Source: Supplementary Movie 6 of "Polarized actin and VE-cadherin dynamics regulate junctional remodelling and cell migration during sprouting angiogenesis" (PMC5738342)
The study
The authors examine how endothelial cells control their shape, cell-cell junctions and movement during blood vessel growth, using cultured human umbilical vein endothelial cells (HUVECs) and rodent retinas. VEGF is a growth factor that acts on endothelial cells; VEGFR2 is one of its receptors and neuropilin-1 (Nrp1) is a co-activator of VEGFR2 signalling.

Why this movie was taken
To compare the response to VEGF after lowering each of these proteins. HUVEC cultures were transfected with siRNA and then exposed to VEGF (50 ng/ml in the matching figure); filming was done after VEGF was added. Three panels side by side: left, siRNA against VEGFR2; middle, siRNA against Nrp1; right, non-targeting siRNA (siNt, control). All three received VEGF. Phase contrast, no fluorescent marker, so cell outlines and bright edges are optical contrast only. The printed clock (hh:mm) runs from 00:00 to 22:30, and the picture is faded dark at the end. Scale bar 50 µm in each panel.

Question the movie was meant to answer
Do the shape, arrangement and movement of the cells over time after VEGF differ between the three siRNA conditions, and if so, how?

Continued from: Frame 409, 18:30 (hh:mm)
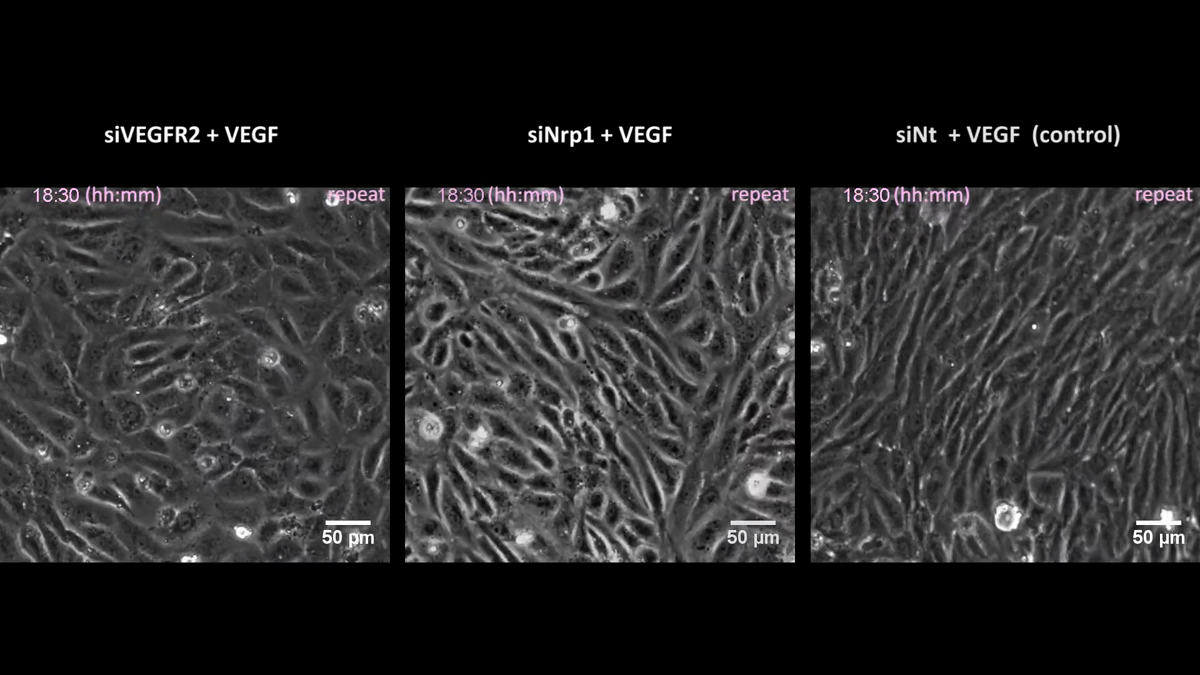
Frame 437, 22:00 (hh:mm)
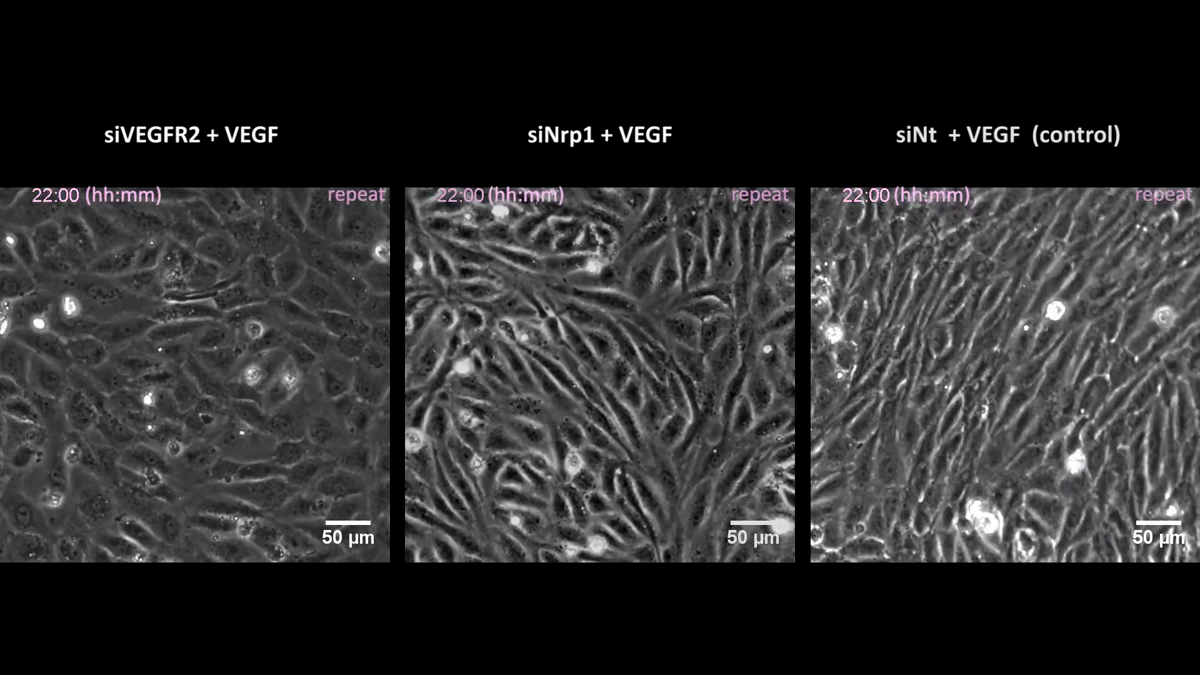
This replay covers hours already described, so it adds no independent evidence, but it clarifies how cells die in an otherwise stable sheet. In the control, ordinary spindles occupy one site at 20:00, a ragged, bubbly cell is there by 21:00, and a compact bright body by 21:30. Farther down, a speckled patch at 21:30 is likewise followed by a compact body at 22:00. Blebbing, then shrinkage, within about an hour suggests apoptosis, probably driven by caspase-activated actomyosin contraction. A VEGFR2-depleted cell that turns ragged at 20:00 also appears to leave a small bright remnant by 21:00, so this sequence is not specific to lost VEGFR2.

Control neighbours stay closely packed and keep their shared axis around these bodies, so local deaths do not visibly disrupt the order. Nrp1-depleted cells again lengthen within streams that meet at angles. VEGFR2-depleted cells remain mostly broad but drift toward a loose common direction, even while cells among them die. Differences in shape and alignment therefore remain stronger evidence than death, although the alignment difference narrows late.

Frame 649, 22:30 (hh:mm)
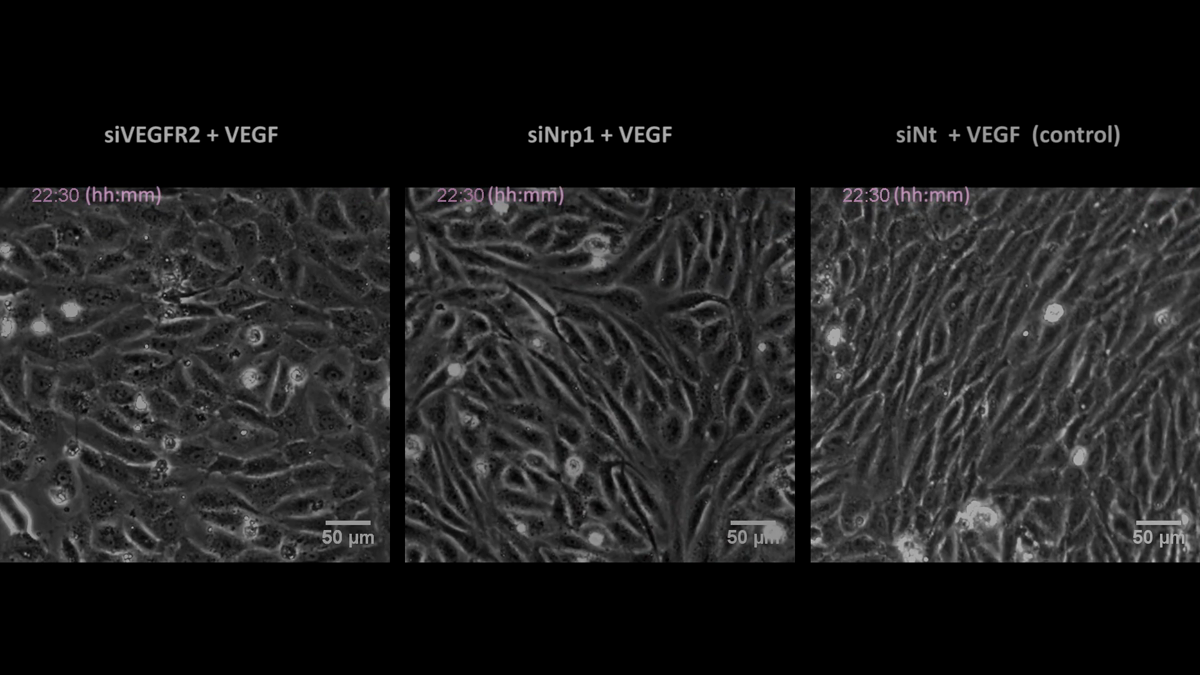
The three cultures keep their separate organisations through the last real half hour, while individual cells continue to turn over. Before this end point is held, the movie also runs through the whole 22.5 hours a third time, with the same cells, so that adds no independent evidence. Control cells remain slender and share an oblique axis, with the fan near the lower edge; Nrp1-depleted spindles stay in streams that meet at angles; VEGFR2-depleted cells are still mostly broad, though more of them now point the same way. The overall darkening is the movie's fade, so edge brightness says nothing about junctions here.

Near the control's lower edge, a ring-shaped cell becomes ragged and a second ragged cluster appears among previously ordinary cells, probably further apoptosis, yet the axis nearby holds. In the VEGFR2-depleted sheet, a narrow, sharp-edged cell gives way to granular material, which could be death or retraction, while other narrow cells appear elsewhere, so elongation is impaired but not impossible.

Altogether, VEGFR2 loss strongly limits elongation and delays alignment, whereas Nrp1 loss allows elongation, less slender than in the control, without field-wide order. That fits a graded VEGFR2 signal acting on actin and junctions, though neither was imaged.

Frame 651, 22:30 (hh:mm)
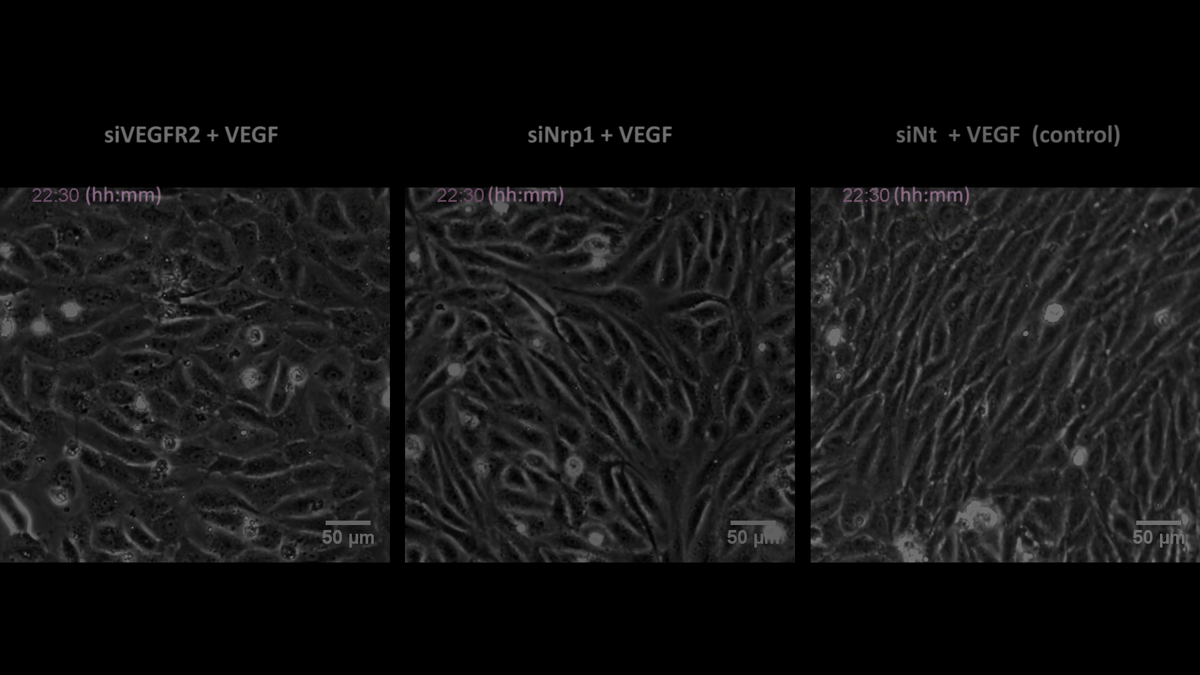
The cells do nothing new here: the clock stays at 22:30 and every outline, rounded cell and ragged cluster keeps its place in all three cultures, so this is the last time point held while the picture fades. The dimming says nothing about junctions, cell thickness or survival.

The end states therefore stand: slender control cells with a largely shared axis, broader Nrp1-depleted spindles in streams that meet at angles, and mostly broad VEGFR2-depleted cells with a loose common direction gained in the last few hours. A graded loss of VEGFR2 signalling to actin and junctions remains a plausible reading. In other work, however, Nrp1 also regulates the traffic of α5 integrin in endothelial cells (PMC11126613), so altered adhesion to the matrix could equally limit field-wide order. Shape and alignment alone cannot separate these.

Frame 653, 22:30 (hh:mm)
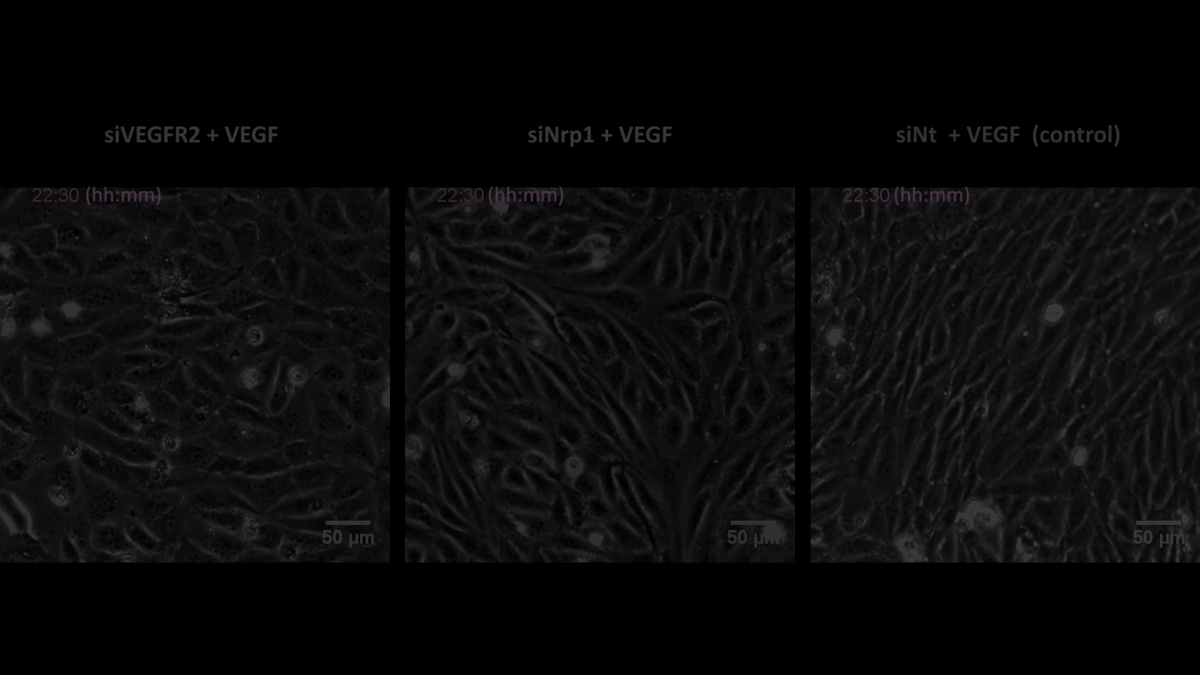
The cells do not change over this interval: all three cultures are still held at 22:30, and every spindle, rounded cell and ragged cluster, including those near the control's lower edge, keeps its shape and place while the picture fades further. No biological time passes, so this stillness does not mean that the cells have stopped moving or that the sheets have reached a final stable state; cells were still shifting and dying in the half hour before.

The conclusion therefore rests on the earlier hours. With VEGF present, control cells became slender and spread an axis they already leaned toward across most of the field, Nrp1-depleted cells formed broader spindles in separate streams, and VEGFR2-depleted cells stayed mostly broad despite shifting furthest, and aligned only loosely and late. Whether those differences come from VEGFR2 signalling to actin and junctions would need untreated cultures, repeat fields and labelled VE-cadherin or actin to test.

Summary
Endothelial cells in a closed sheet can lengthen and slide past neighbours only if actin and junctions are remodelled together. In other work, VEGF drives this through VEGFR2, with Nrp1 strengthening the signal. All three cultures began nearly confluent; control and Nrp1-depleted cells already leaned toward a direction, VEGFR2-depleted cells toward none. Some cells flattened by 00:30 in each, but a brightness step prevents ranking this. Control cells changed little until about 03:00, then lengthened and aligned together, so that most of the field shared the original oblique axis by 08:00–09:00 and kept it to 22:30. Nrp1-depleted cells formed broader spindles in shifting streams that met at angles; they were plumper at 18:30 and longer again by 22:00. VEGFR2-depleted cells stayed mostly broad while shifting furthest, and gained a loose common direction only after about 18:30. Some cells rounded up or became ragged, probably dying, in every culture, while the sheets stayed largely closed. The movie plays the same 22.5 hours three times, so the replays add no independent evidence.

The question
Yes, shape, arrangement and movement differ; the cause is answered only partly. Between 00:30 and 09:30, control cells become slender and largely co-aligned, Nrp1-depleted cells lengthen less and align only in streams, and VEGFR2-depleted cells mostly fail to lengthen. At 22:30 elongation still ranks control, then Nrp1-depleted, then VEGFR2-depleted, but field-wide order is now similarly low in the two knockdowns. Local displacement runs the other way: about 10 µm per hour with VEGFR2 lowered, 7–8 with Nrp1 lowered and 5–6 in the control. These are image-based estimates, not tracked cells, and do not show directed migration. The elongation ranking fits VEGFR2 being needed and Nrp1 strengthening its signal. This movie has one field per condition, unequal starting order, no VEGF-free culture and no measure of knockdown. The paper's companion film (Supplementary Movie 5) of HUVECs without these knockdowns helps: local alignment more than doubled with VEGF over 30 hours but rose only by about a third with PBS. Dependence on VEGF is therefore likely, though not tested in the knockdowns.

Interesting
Control cells lengthen and align over the same hours, after a lag of about three hours and along an axis already favoured at the start. Elongation may amplify a small bias through neighbour contact, or a shared cue may drive both. I am fairly confident of the timing, less of the cause. Segment cells, measure aspect ratio and alignment over time in fields with different starting order, and block elongation with a Rho-kinase or Rac inhibitor at different times.

VEGFR2-depleted cells shift most yet elongate least, and begin to align only late. Less elongated cells may hold neighbours less firmly, cell death may open space, or late order may reflect returning receptor. The late alignment is clear in this one field; its cause is unknown. Track labelled nuclei, follow VEGFR2 protein over the same hours, and use independent siRNAs, siRNA-resistant VEGFR2 and a live caspase reporter to separate movement from the wave of rounding at 03:30–05:00.

Nrp1-depleted streams persist but keep meeting at angles. Weak VEGFR2 signalling, altered adhesion or starting order could stop neighbours agreeing on one direction. In mice, Nrp1 that cannot bind VEGF still supports normal vessels, while loss of Nrp1 lowers VEGFR2 at the cell surface (PMC4197402). Measure surface VEGFR2, compare many fields at matched density and lower VEGF doses, and rescue with Nrp1 that cannot bind VEGF; rescue would favour receptor supply over VEGF capture.

